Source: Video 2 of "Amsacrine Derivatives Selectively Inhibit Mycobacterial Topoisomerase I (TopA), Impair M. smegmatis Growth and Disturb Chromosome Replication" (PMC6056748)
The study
The authors made derivatives of amsacrine, a drug that targets topoisomerases, and tested them on purified Mycobacterium smegmatis topoisomerase I (TopA), on bacterial growth, and on chromosome replication in living cells.

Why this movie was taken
It is one of four movies of M. smegmatis strain JH01 in a microfluidic flow chamber; the others show 120 µM amsacrine, 30 µM XC-4 and the solvent control (DMSO). Here the cells are supplied with fresh medium containing 120 µM XC-4, one of the derivatives. JH01 makes DnaN, the beta subunit of DNA polymerase III, fused to EGFP; a green focus marks a replication complex (replisome). Green fluorescence is merged with a grey DIC image. Single panel. The methods give one image every 10 min; no clock is printed, and when the first frame was taken relative to drug addition is not stated. Scale bar 5 µm. The paper does not identify the rounded squares or the wavy line in the background.

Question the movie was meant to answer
How many DnaN-EGFP foci do cells have during exposure to 120 µM XC-4, and how do the foci and the cells behave over time?

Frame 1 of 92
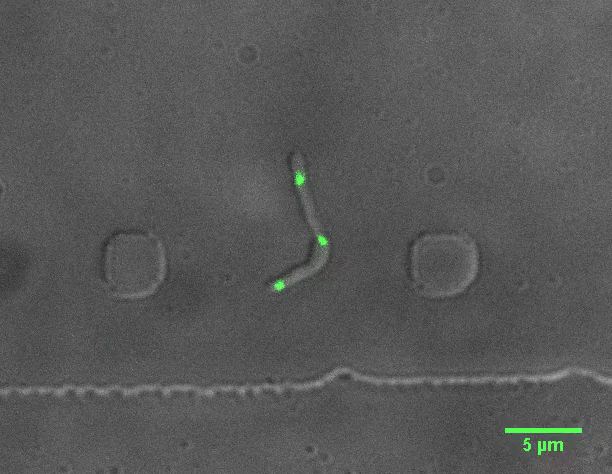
Mycobacterium smegmatis is a rod that grows by adding wall at its poles, divides at a septum and often leaves its daughters hinged in a V. Its circular chromosome is copied by two replisomes that start at the origin and travel in opposite directions. DnaN is the sliding clamp that holds polymerase on DNA, so clustered DnaN-EGFP marks ongoing replication; a focus can contain one replisome or two lying close together, and foci disperse when a round ends. TopA, the main type I topoisomerase in mycobacteria, removes excess negative supercoils. If XC-4 blocks it in cells, disturbed supercoiling could alter initiation, fork progress or chromosome separation, and hence foci, growth and division.

The bacterium here is replicating DNA, or at least holds assembled replisomes: three compact DnaN foci stand out, one near each end and one close to the bend. The bent rod is roughly 11 µm long, generous for a single M. smegmatis cell, so it is probably a late predivisional cell or two daughters still joined near the bend, but no septum is resolved. The foci therefore cannot yet be assigned per cell. Because time since drug addition is unknown, this frame is not necessarily an untreated baseline.

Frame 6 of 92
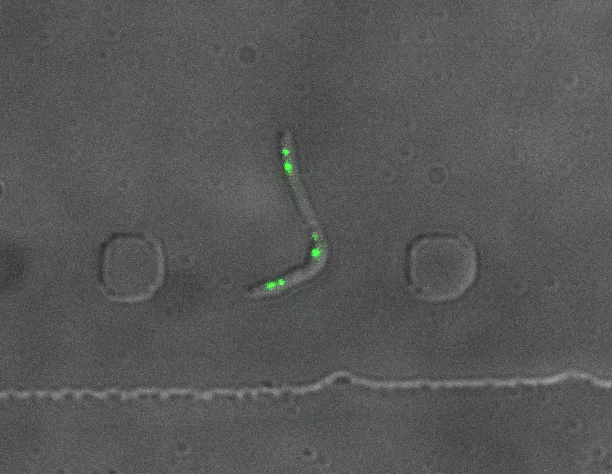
The bacterium is still elongating, and its replication complexes are coming apart into pairs. Over about 50 min the rod lengthens from roughly 11 to 14 µm. Both tips extend outward, as expected for polar wall growth, and the lower-left tip now reaches well beyond a focus that began almost at the pole.

Each of the three DnaN foci stretches and then resolves into two, about 0.7–1 µm apart. The one near the bend splits first and keeps a fainter partner, the upper one follows, and the remaining one separates only in the last frame. The likeliest reading is that each original focus held two replisomes, which are now far enough apart to resolve as they copy opposite chromosome arms. Six foci therefore need not mean that new rounds have started, although re-initiation is possible. In other work, mycobacterial replisomes split and rejoin, so the latest separation may be transient.

XC-4 has not stopped growth at this stage, and no completed division is resolved.

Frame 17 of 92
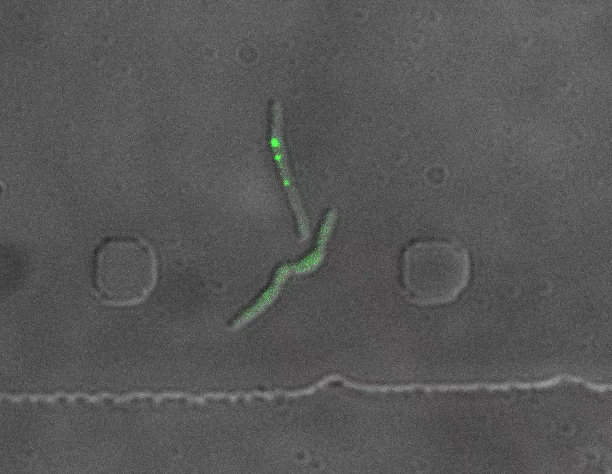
The bacterium proves to be two cells at different replication stages. By about 40–50 min into this interval their new ends slide past each other just above the old bend, so the original three foci divide into one for the upper cell and two for the lower.

The lower cell apparently finishes replicating. Both its DnaN clusters vanish within one 10-min step, at frame 14, while diffuse fluorescence remains along the rod, as expected if clamps leave the DNA when two sister chromosomes terminate together. By frame 17 it kinks sharply near its middle, between the former cluster sites, probably as a septum splits and the daughters snap into a V. Drug-induced replisome collapse could also disperse DnaN, but the upper cell, in the same medium, retains foci.

The upper cell is still replicating: one bright focus persists, while fainter partners come and go, leaving three foci now. The third could mark re-initiation or clamps trailing a fork. Both cells have lengthened, the upper to roughly 9.5 µm and the lower to roughly 11 µm, so 120 µM XC-4 still permits growth.

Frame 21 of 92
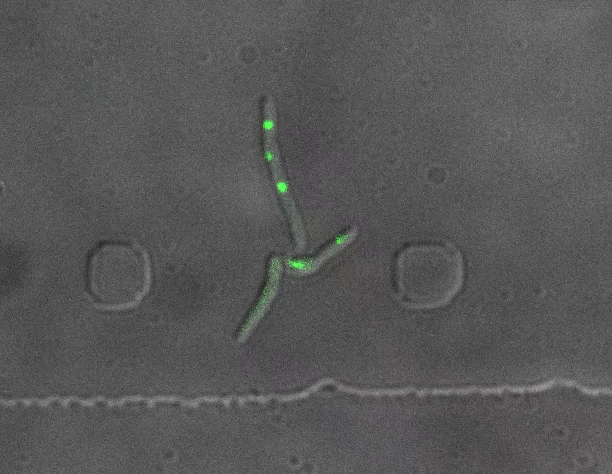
The two daughters of the lower cell now behave independently, and one has probably started replicating again. They fold into a sharper V at the old mid-cell kink. Around 30 min into the interval, two DnaN foci assemble in the daughter beside the upper cell as its diffuse signal falls, whereas its sister keeps dispersed DnaN, suggesting that their cytoplasms are already separate. Two foci roughly 3 µm apart suggest that this daughter inherited two chromosomes, each re-initiating, which fits the parent's two earlier replication clusters. By the end, the focus nearer the hinge is elongated, perhaps as its replisomes move apart.

The upper cell's foci first dim, leaving one bright spot, and then become two bright foci flanking a fainter one. New rounds on separated sister origins, with an old fork finishing between them, would explain this, but so would replisomes splitting. The synchronous brightening could partly reflect focus, though the sister stays diffuse. XC-4 has evidently not yet blocked replisome assembly here.

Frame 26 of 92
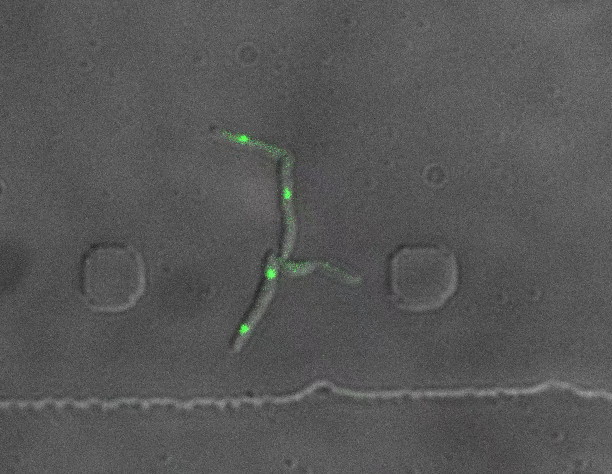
The cells keep growing and probably divide twice more, while replication starts and stops on separate schedules. The lower-left sister, until now holding only dispersed DnaN, assembles two foci within one 10-min step. They sit near opposite ends and persist, so it has probably begun replicating two chromosomes about 30 min after its sibling, and it lengthens slightly, from about 6.2 to 6.7 µm.

That sibling bends abruptly between its two foci, which fade and then disperse within about 20 min. It is probably snapping apart at a septum. Its foci lasted only about 40 min, whereas an untreated M. smegmatis round takes about 2 h [PMC6761567], so my earlier re-initiation reading is weaker: they may have been late forks finishing, or new replisomes that collapsed under XC-4. Its outer half looks thin and pale, perhaps tilted out of focus.

The upper cell then snaps into a V, leaving one focus beyond the kink and two below. The focus nearest the kink then disappears, consistent with an old fork terminating, leaving one in each probable daughter.

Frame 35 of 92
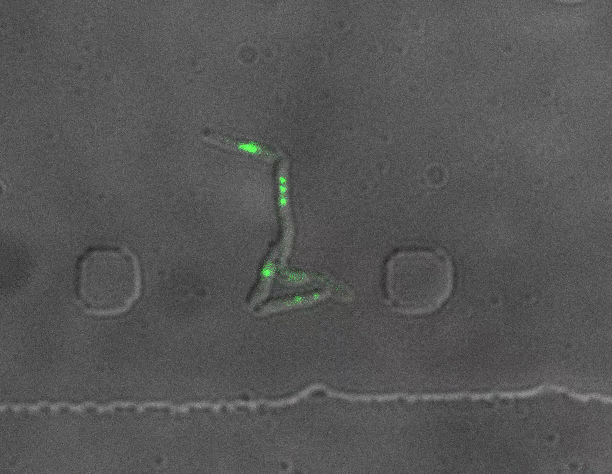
The lower-left sister divides after all, while growth and replication diverge across the family. Within one 10-min step it snaps between its two DnaN foci, then folds into a tight V, giving each daughter one replication cluster. So those foci probably marked separated chromosomes. The inner daughter's cluster stays bright and briefly resolves into two; the outer daughter lengthens from about 4 to 5 µm while its focus fades into two weak, diffuse patches, perhaps as replication ends or replisomes destabilise.

In the upper pair, one daughter's focus almost disperses, then re-forms as a pair that merges into a large bright cluster. The other's focus becomes two or three within 1.5 µm, from replisomes separating or, less certainly, extra initiation. Neither daughter lengthens clearly.

The sibling beside them keeps mainly dispersed DnaN throughout these 90 min and does not lengthen; its proposed division remains unconfirmed. A long replication gap and slowing growth could be XC-4 taking effect, but without the DMSO comparison this is a guess.

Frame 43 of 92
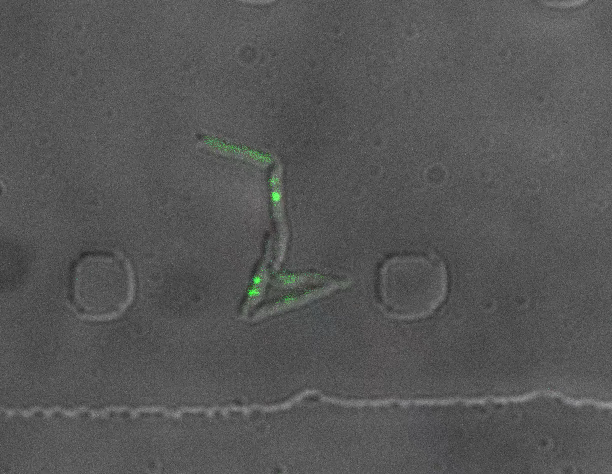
One cell in the upper pair probably ends its replication round while its sister's replisomes draw together. The outermost daughter keeps a large DnaN cluster for about 40 min, then loses it within one 10-min step. Diffuse signal fills its whole rod and persists, so the clamps have left the DNA rather than been lost. Termination fits best, but fork collapse under XC-4 would look similar. Its sister's three foci crowd together, become two, then one bright focus with a faint partner. Replisomes converging toward the terminus would explain this better than the extra initiation I considered earlier.

In the lower V, the inner daughter's focus smears out and re-forms as two sharp foci about 1 µm apart, from replisomes separating or re-initiating. The outer daughter briefly forms a bright focus, then returns to weak patches, so its replisomes look unstable. The neighbouring sibling still holds only dispersed DnaN.

The V's two daughters appear to lengthen by roughly 1 µm each, whereas the upper pair barely grows, so any growth inhibition is uneven.

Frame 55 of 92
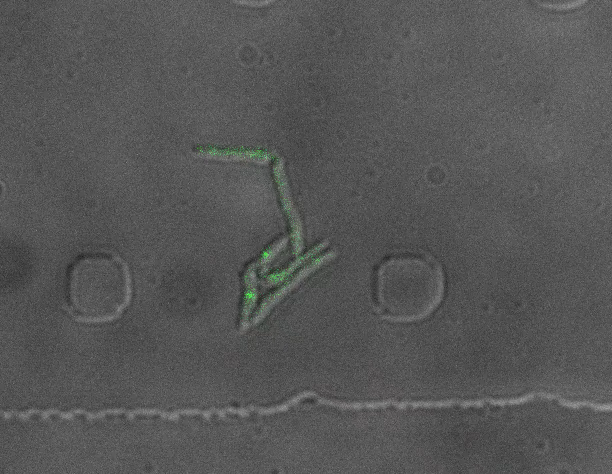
The inner daughter of the lower V appears to complete a cell cycle in XC-4, while its relatives fall out of replication. Its two DnaN foci disperse within one 10-min step, and diffuse signal fills the rod for about 70 min, as expected after termination. A single focus then assembles in one half while the haze falls, but it dissolves again 10 min later, perhaps an abortive or unstable initiation. In the last 10 min both halves gain a focus and the rod snaps sharply between them, so probably two new daughters have each begun replicating. This cell lengthens by about a quarter. The earlier paired foci were therefore more likely late replisomes than re-initiation.

The inner cell of the upper pair briefly shows two foci again, so its replisomes were not steadily converging; it then loses both and stays diffuse. For about an hour, around frames 47–52, no cell holds a bright compact focus, suggesting a family-wide pause in replication. Untreated cells keep DnaN dispersed for only about half an hour between rounds [PMC6761567]. XC-4 is a plausible cause, but the dividing cell shows that any block is incomplete. Growth is uneven: the upper pair and the sibling barely lengthen, whereas the V's outer daughter grows from about 6 to 7 µm. Shared focal drift could contribute, though the persistent haze favours real dispersal.

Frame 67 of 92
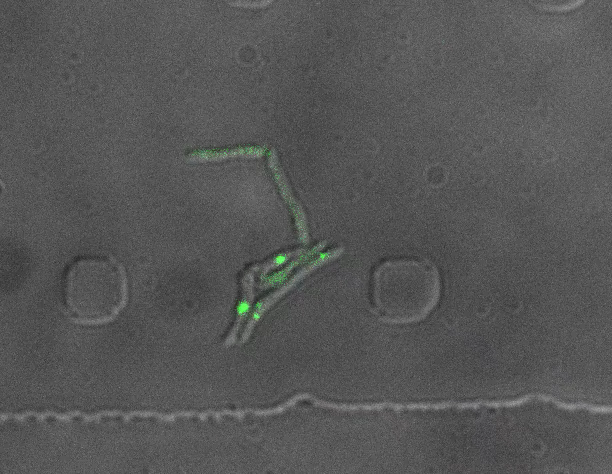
Replication now divides the family into active and idle cells. Each new daughter of the recent division keeps one replication cluster for the full 2 h, and these DnaN foci brighten as clamps accumulate. The upper one splits into two at about 60 min and then merges again, so it probably holds both replisomes. In other work an untreated round takes about this long [PMC6761567], so forks appear to be sustained in XC-4. Both daughters lengthen by roughly a fifth to a quarter, and the lower one separates from the old V hinge to lie beside its neighbour.

That neighbour, the V's outer daughter, lengthens by about a quarter, from 7 to 9 µm. Within the last 20 min it assembles foci near opposite ends, two of them close together, probably initiating on two separated chromosomes. Its lack of replication was therefore a long delay, not the lasting arrest I suggested.

The upper pair stays diffuse and does not grow, and the sibling inside the cluster shows only hazy DnaN. These three cells appear stalled, perhaps by XC-4.

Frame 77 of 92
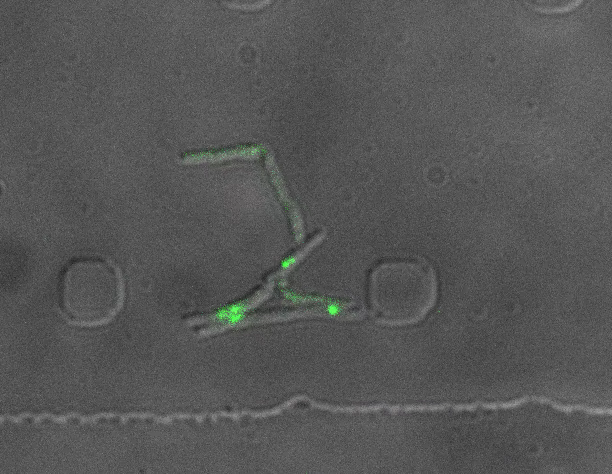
Replication is breaking into distinct patterns within the active group. The lower of the two recent daughters holds its replisomes only intermittently: its DnaN cluster splits into smaller spots, disperses along the rod about 30 min in, re-forms as one bright focus 10 min later, then dissolves into haze again. By the last 20–30 min DnaN has gathered into a crowded group. Untreated cells keep DnaN dispersed for about half an hour after a round ends [PMC6761567], so this brief gap is not clear evidence of termination. Forks collapsing and restarting under XC-4, or a short gap before re-initiation on sister chromosomes, would both fit. The adjoining cell's cluster now overlaps, so I cannot count the foci reliably.

The upper daughter keeps its cluster throughout, splitting only at the end. At well over 3 h, its round seems unusually long, perhaps because its forks move slowly. It still lengthens by about a fifth.

The V's outer daughter also grows about 20% and keeps clusters near both ends, supporting replication of two chromosomes, although its brighter focus lies close to the sibling's tip. That sibling swings free as the cluster rearranges, with DnaN still mostly diffuse. The upper pair remains idle.

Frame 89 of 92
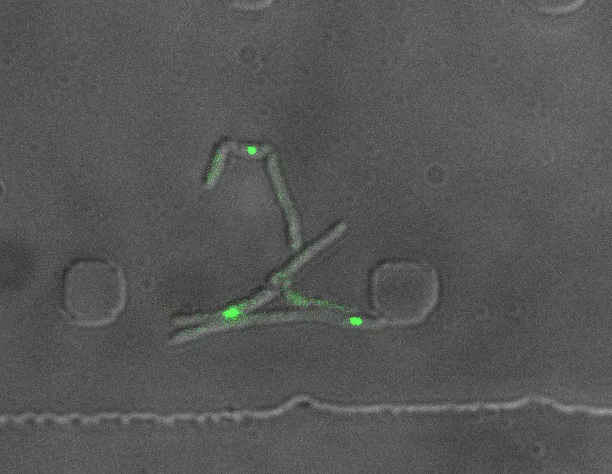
Another supposedly stalled cell resumes its cycle. The outermost daughter of the upper pair, with only diffuse DnaN for more than 7 h, assembles a bright focus near the hinge after about 100 min. Within another 20 min its rod snaps sharply at mid-cell, probably dividing. The focus stays in the inner half and the diffuse signal in the outer, so their cytoplasms were probably already separate, and only one daughter has initiated. My earlier "stalled" reading was therefore wrong for this cell: its division and initiation were delayed, perhaps by XC-4. Its partner remains idle.

The upper recent daughter's focus breaks up and disperses after about 4.5 h, a slow round apparently ending, while the cell keeps lengthening. The V's outer daughter loses both clusters at nearly the same time, consistent with two chromosomes terminating together, then forms one new focus toward one pole and grows by about a quarter. The lower recent daughter's foci spread into a row, then gather into one bright cluster, which favours mobile replisomes over many new initiations.

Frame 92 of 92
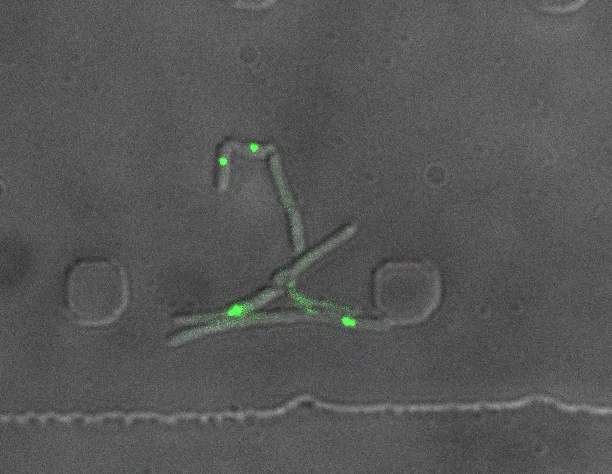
The last daughter of the recent upper division probably starts replicating, about 40 min after its sister. Its DnaN stays diffuse for the first 10 min, then gathers within one 10-min step into a compact focus near the new hinge, as the haze along the rod falls. Existing clamps have evidently been recruited to DNA. The new focus beside its sister's supports separate cytoplasms and a completed division, and the V folds tighter.

The lower recent daughter keeps its bright cluster, while the V's outer daughter's focus elongates slightly, perhaps as paired replisomes shift apart. This rod is now about 14 µm long, and haze persists in the end away from the focus, so it may already hold two cytoplasms. The sibling's haze also parts near its middle in the last frame, consistent with the division proposed earlier. The upper recent daughter and the upper pair's remaining partner still lack compact foci.

After about 15 h, seven to nine cells carry four bright foci, mostly none or one per cell. Total rod length has risen only about fourfold; in the DMSO movie it rises about threefold within 4 h. XC-4 probably slows and desynchronises the cycle without abolishing initiation, although each condition is shown in only one field.

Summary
*M. smegmatis* grows from its poles, copies its chromosome with DnaN-clamped replisomes, then splits at a septum. DnaN-EGFP foci mark active or assembled replisomes; diffuse DnaN marks cells between rounds or with collapsed forks. Two joined cells begin with three foci, which resolve into pairs by 50 min, probably as replisomes separate. The lower cell loses its foci just after 2 h and snaps into a V by about 2.7 h. Its daughters assemble foci 30 min apart, and further probable divisions follow by about 4.5 h. Total rod length roughly doubles, from 11 to 24 µm, in these first 4 h, but takes the remaining 11 h to double again.

From about 6.5 h cells drop out of replication, and for about an hour (frames 47–52) none holds a bright compact focus. One lineage then reassembles foci and divides at 9 h. Others hold diffuse DnaN for hours: one initiates at about 11 h, one assembles a focus and snaps apart near 14.5 h, and one stays idle without growing. Seven to nine cells exist at 15 h. Slowed, desynchronised cycling is a plausible XC-4 effect.

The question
Cells in the 120 µM XC-4 movie mostly have zero, one or two compact foci, with brief counts of three or more. Two cells share three foci at frame 1 and six at frame 6. The upper cell has three at frame 21. At frame 43 two cells have two each, one of them faint, and three have none; at frames 47–52 no cell has a bright one; at frame 92 seven to nine cells share four. Foci split, merge, disperse and reassemble, so initiation, growth and division are not abolished (frames 55, 67, 89, 92), nor do foci rise lastingly.

The controls differ clearly. In DMSO total rod length triples in under 4 h, a doubling time near 2.3 h, and bright foci rise from about six to more than thirty by 7.5 h, never vanishing from the whole family after the first frame. Cells in 30 µM XC-4 and 120 µM amsacrine also multiply into crowded microcolonies. Slow multiplication is therefore seen only in the 120 µM XC-4 movie. It cannot be separated into direct replication block and general growth inhibition, each condition shows one field, and drug timing is unstated. In another study of this strain, cells had 5 h without drug, 5 h with it and 7 h of washout [PMC8069432]; if that schedule applied here, early growth and late recovery could reflect it.

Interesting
First, the outermost upper daughter loses its foci by about 6.5 h yet snaps only near 14.5 h, after little lengthening, whereas the first lower cell took about 40 min or less. Untreated cells keep DnaN dispersed for only about half an hour between rounds [PMC6761567]. Division may be uncoupled from termination, perhaps because tangled sister chromosomes delay the septum. Confidence is moderate for the delay, low for the cause. Labelled origin and terminus, plus an FtsZ or Wag31 marker, would test it.

Second, growth and replication separate between relatives. The V's outer daughter lengthens from about 5 to 14 µm in 9.5 h without visibly snapping apart, whereas one upper cell stays near 7 µm for 11 h. Inherited poles, chromosome number or drug uptake could differ. Confidence is high for the contrast, low for the reason. Pole-age tracking of many cells, with a septum marker, with and without XC-4, would help.

Third, one recent daughter holds a focus for about 4.5 h, against about 2 h for an untreated round [PMC6761567], while its sister's cluster disperses and re-forms twice within an hour. Slow forks in one and collapse and restart in the other could explain this, as could overlapping rounds; confidence is low to moderate. SSB labelling, DNA-fibre measurements and TopA depletion or overexpression would distinguish these.

